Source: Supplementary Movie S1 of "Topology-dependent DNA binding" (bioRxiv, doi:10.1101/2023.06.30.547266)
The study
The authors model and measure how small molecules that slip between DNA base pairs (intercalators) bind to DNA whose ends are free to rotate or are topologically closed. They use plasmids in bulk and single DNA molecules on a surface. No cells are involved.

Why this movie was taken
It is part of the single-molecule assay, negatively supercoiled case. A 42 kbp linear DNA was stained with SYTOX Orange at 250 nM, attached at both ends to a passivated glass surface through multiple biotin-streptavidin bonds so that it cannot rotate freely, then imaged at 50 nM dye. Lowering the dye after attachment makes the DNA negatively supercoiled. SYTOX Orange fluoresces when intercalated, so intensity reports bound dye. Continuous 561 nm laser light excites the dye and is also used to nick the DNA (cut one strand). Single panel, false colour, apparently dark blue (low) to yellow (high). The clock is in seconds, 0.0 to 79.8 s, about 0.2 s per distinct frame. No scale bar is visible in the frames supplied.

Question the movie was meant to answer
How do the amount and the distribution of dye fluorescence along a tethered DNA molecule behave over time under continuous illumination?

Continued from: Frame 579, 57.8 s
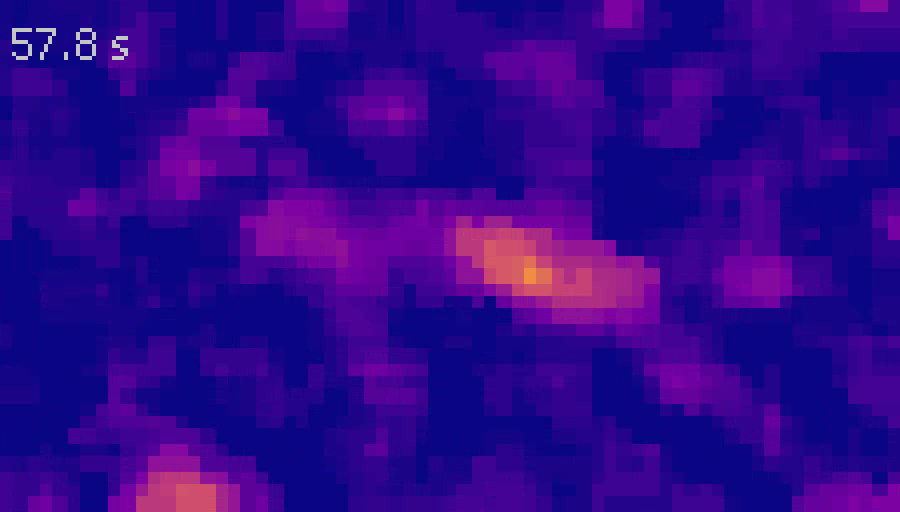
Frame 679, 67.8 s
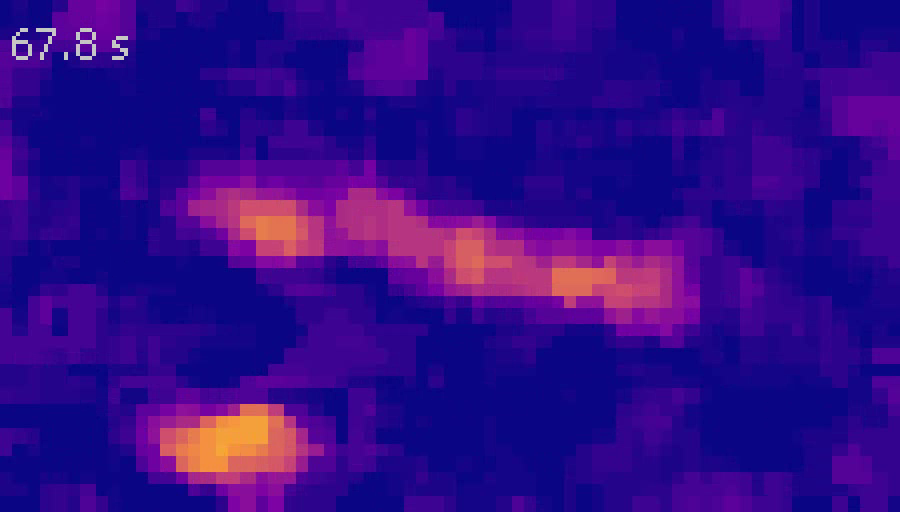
The DNA keeps behaving as a relaxed tether. No saturated focus has appeared for about 21 s, since the brief pair at 46.6 s, whereas before 42 s such foci were missing only from single frames. That persistence fits the nick: with one strand free to swivel, plectonemes should not re-form.

The remaining density is shallow and shifting. It is weighted toward the near anchor at 59.6 s, nearly even along a sagging span at 61.2 s, gathered in a broad central-to-far arch at 66.0 s, and spread over the line with modest peaks at 67.8 s. Thermal bending of slack DNA probably explains this, though small coils remain possible.

At 64.4 s a dim gap divides the molecule, but signal bridges it again by 64.6 s, so this was not a double-strand break. The summed dye signal flickers from frame to frame by about a fifth and averages a little over half of its level before 42 s, with no recovery. The neighbour has returned to its early brightness, so the loss belongs to this molecule, as relief of its torsional stress predicts; slow photodamage may add to it.

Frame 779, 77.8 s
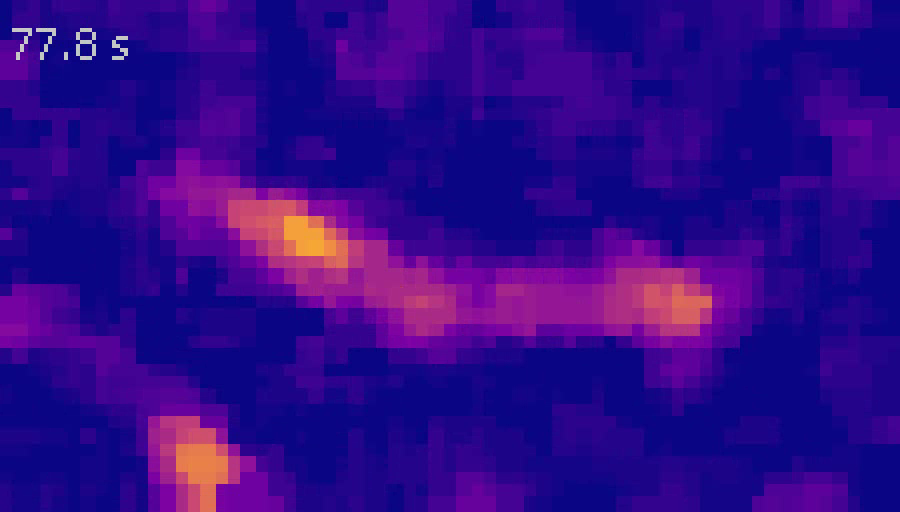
The DNA still behaves mostly as a relaxed, slack tether, and the compact spots that challenge this do not last. One lies beside the near anchor at 70.4 s. At 71.2 s a compact, unsaturated focus sits on the far arm while the rest of the molecule is dim and patchy, and the near arm strays sideways. By 71.4 s that focus has spread into a broad band. A thermal bunch of slack would explain so brief a focus. A small surviving plectoneme is not excluded, but none persists or pools length as before 42 s.

The dye profile is shallow at 74.4 s, weighted toward the near arm at 76.0 s, and at 77.8 s has modest peaks on the near arm and at the far end, joined by a sagging continuous span. That continuity again argues against a double-strand break. The summed dye signal, averaged over this interval, is close to that of the previous ten seconds, at about half of its level before 42 s. So nearly all of the loss came with the abrupt drop or in the following 15 s, which steady bleaching alone would not produce.

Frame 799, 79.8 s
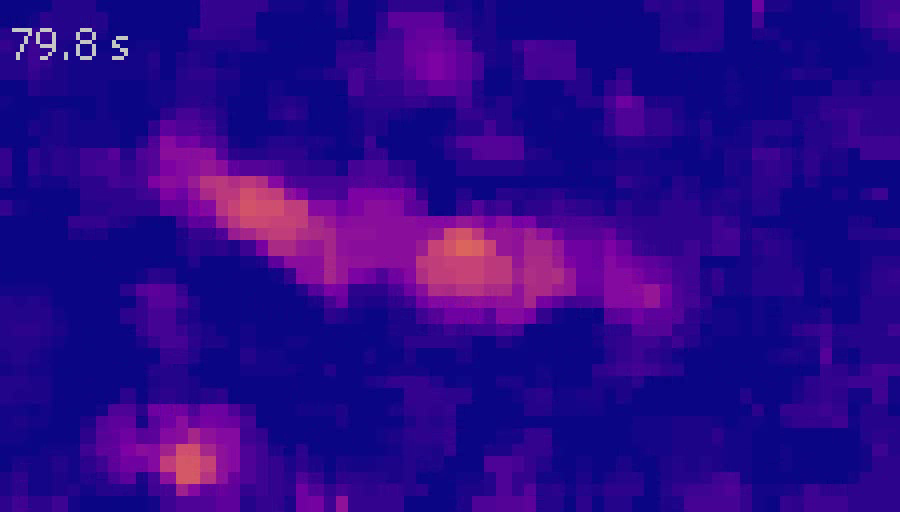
The DNA ends the movie as it has been since the drop near 42.4 s, as a tether that probably swivels freely and bends thermally. Its dye-bound length shifts within fractions of a second but forms no saturated focus. Two modest patches lie on the near arm at 78.0 s and join into one brighter, elongated patch at 78.2 s. By 78.4 s the molecule is dim and gapped beyond its middle, and at 78.8 s signal bridges the gap, so this was another brief thinning or focus loss rather than a double-strand break. The DNA then bunches at two sites, near the middle at 79.6 s, and again in two broad, linked patches at 79.8 s.

The neighbour saturates at 78.0 s, so DNA in this field can still bind enough dye to look bright when gathered, while this molecule keeps roughly half of its early signal. Bleaching alone therefore explains the lost foci poorly. A single-strand nick at about 42.2 to 42.6 s remains the best reading, inferred from the abrupt, lasting loss of dye signal together with the plectoneme-like foci; small residual coils cannot be excluded.

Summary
One 42 kbp DNA molecule, held at both ends so that it cannot swivel, exchanges SYTOX Orange with the solution. Each bound dye unwinds the helix, so lowering the dye at fixed linking number leaves the DNA negatively supercoiled. That stress coils the DNA into plectonemes and favours dye binding.

From 0 to 42 s, compact saturated foci wandered, merged and split, as at 0.0, 9.8 and 21.8 s, and were missing only from single frames. Plectonemes trading writhe probably explain them, though thermally moving slack could contribute. The summed dye signal stayed level.

Between about 42.2 and 42.6 s the central foci vanished and the summed signal dropped by about a third, without recovering. A single-strand nick, letting the DNA swivel, lose its coils and release the extra dye, is the likeliest cause. Dye stayed gathered beside the near anchor until about 47 s. The tether then showed dimmer, shifting patches (47.8, 79.8 s). Dim gaps at 43.0, 46.0, 64.4 and 78.4 s refilled, so no double-strand break was seen.

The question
The movie answers both parts. The amount of bound dye is level for 42 s under continuous illumination, falls to about two thirds within roughly half a second, then declines slowly to about half. The abruptness, the level start and a neighbour that ends as bright as it began argue against simple bleaching or defocus. In other work, negatively supercoiled DNA also loses SYTOX Orange signal on photo-nicking (PMC13365190), and the companion positively supercoiled molecule instead brightens by about half near 40 s. The size of the drop is approximate, because the display clips bright peaks and faint DNA.

The distribution changes from mobile saturated foci to weaker patches, with the far third holding more of the signal afterward (about 28%, against 19%). Single frames never become lastingly even. The nick itself is inferred, not seen.

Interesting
1. Two foci coexist from 23.8 to 28.2 s and fuse by 28.4 s; another pooling lasts from about 15.2 to 20.4 s, with a brief split at 17.2 s. Plectonemes may pool writhe to save end loops, against the entropy of having several coils. Moderately sure of the pooling, less of the cause. Compare the lifetimes of pairs and single clusters across molecules and degrees of supercoiling.

2. The dye signal falls within about half a second, but density lingers beside the near anchor for some 5 s, with brief saturated foci at 43.2 and 46.6 s. A last coil, bunched slack or a surface-held segment could explain it. Fairly sure of the observation, unsure of the cause. Align many molecules to the signal drop and ask whether such gathering recurs and where.

3. The middle of the tether strays sideways more after the drop, by roughly one and a half to two times, probably because unwound plectonemes release slack. Moderately sure: dimmer signal makes position noisier, but the companion molecule also arches more after its step, when it is brighter. Measure sideways fluctuations before and after nicking in many molecules; adding a nicking enzyme with brief, sparse imaging would separate topology from photodamage.

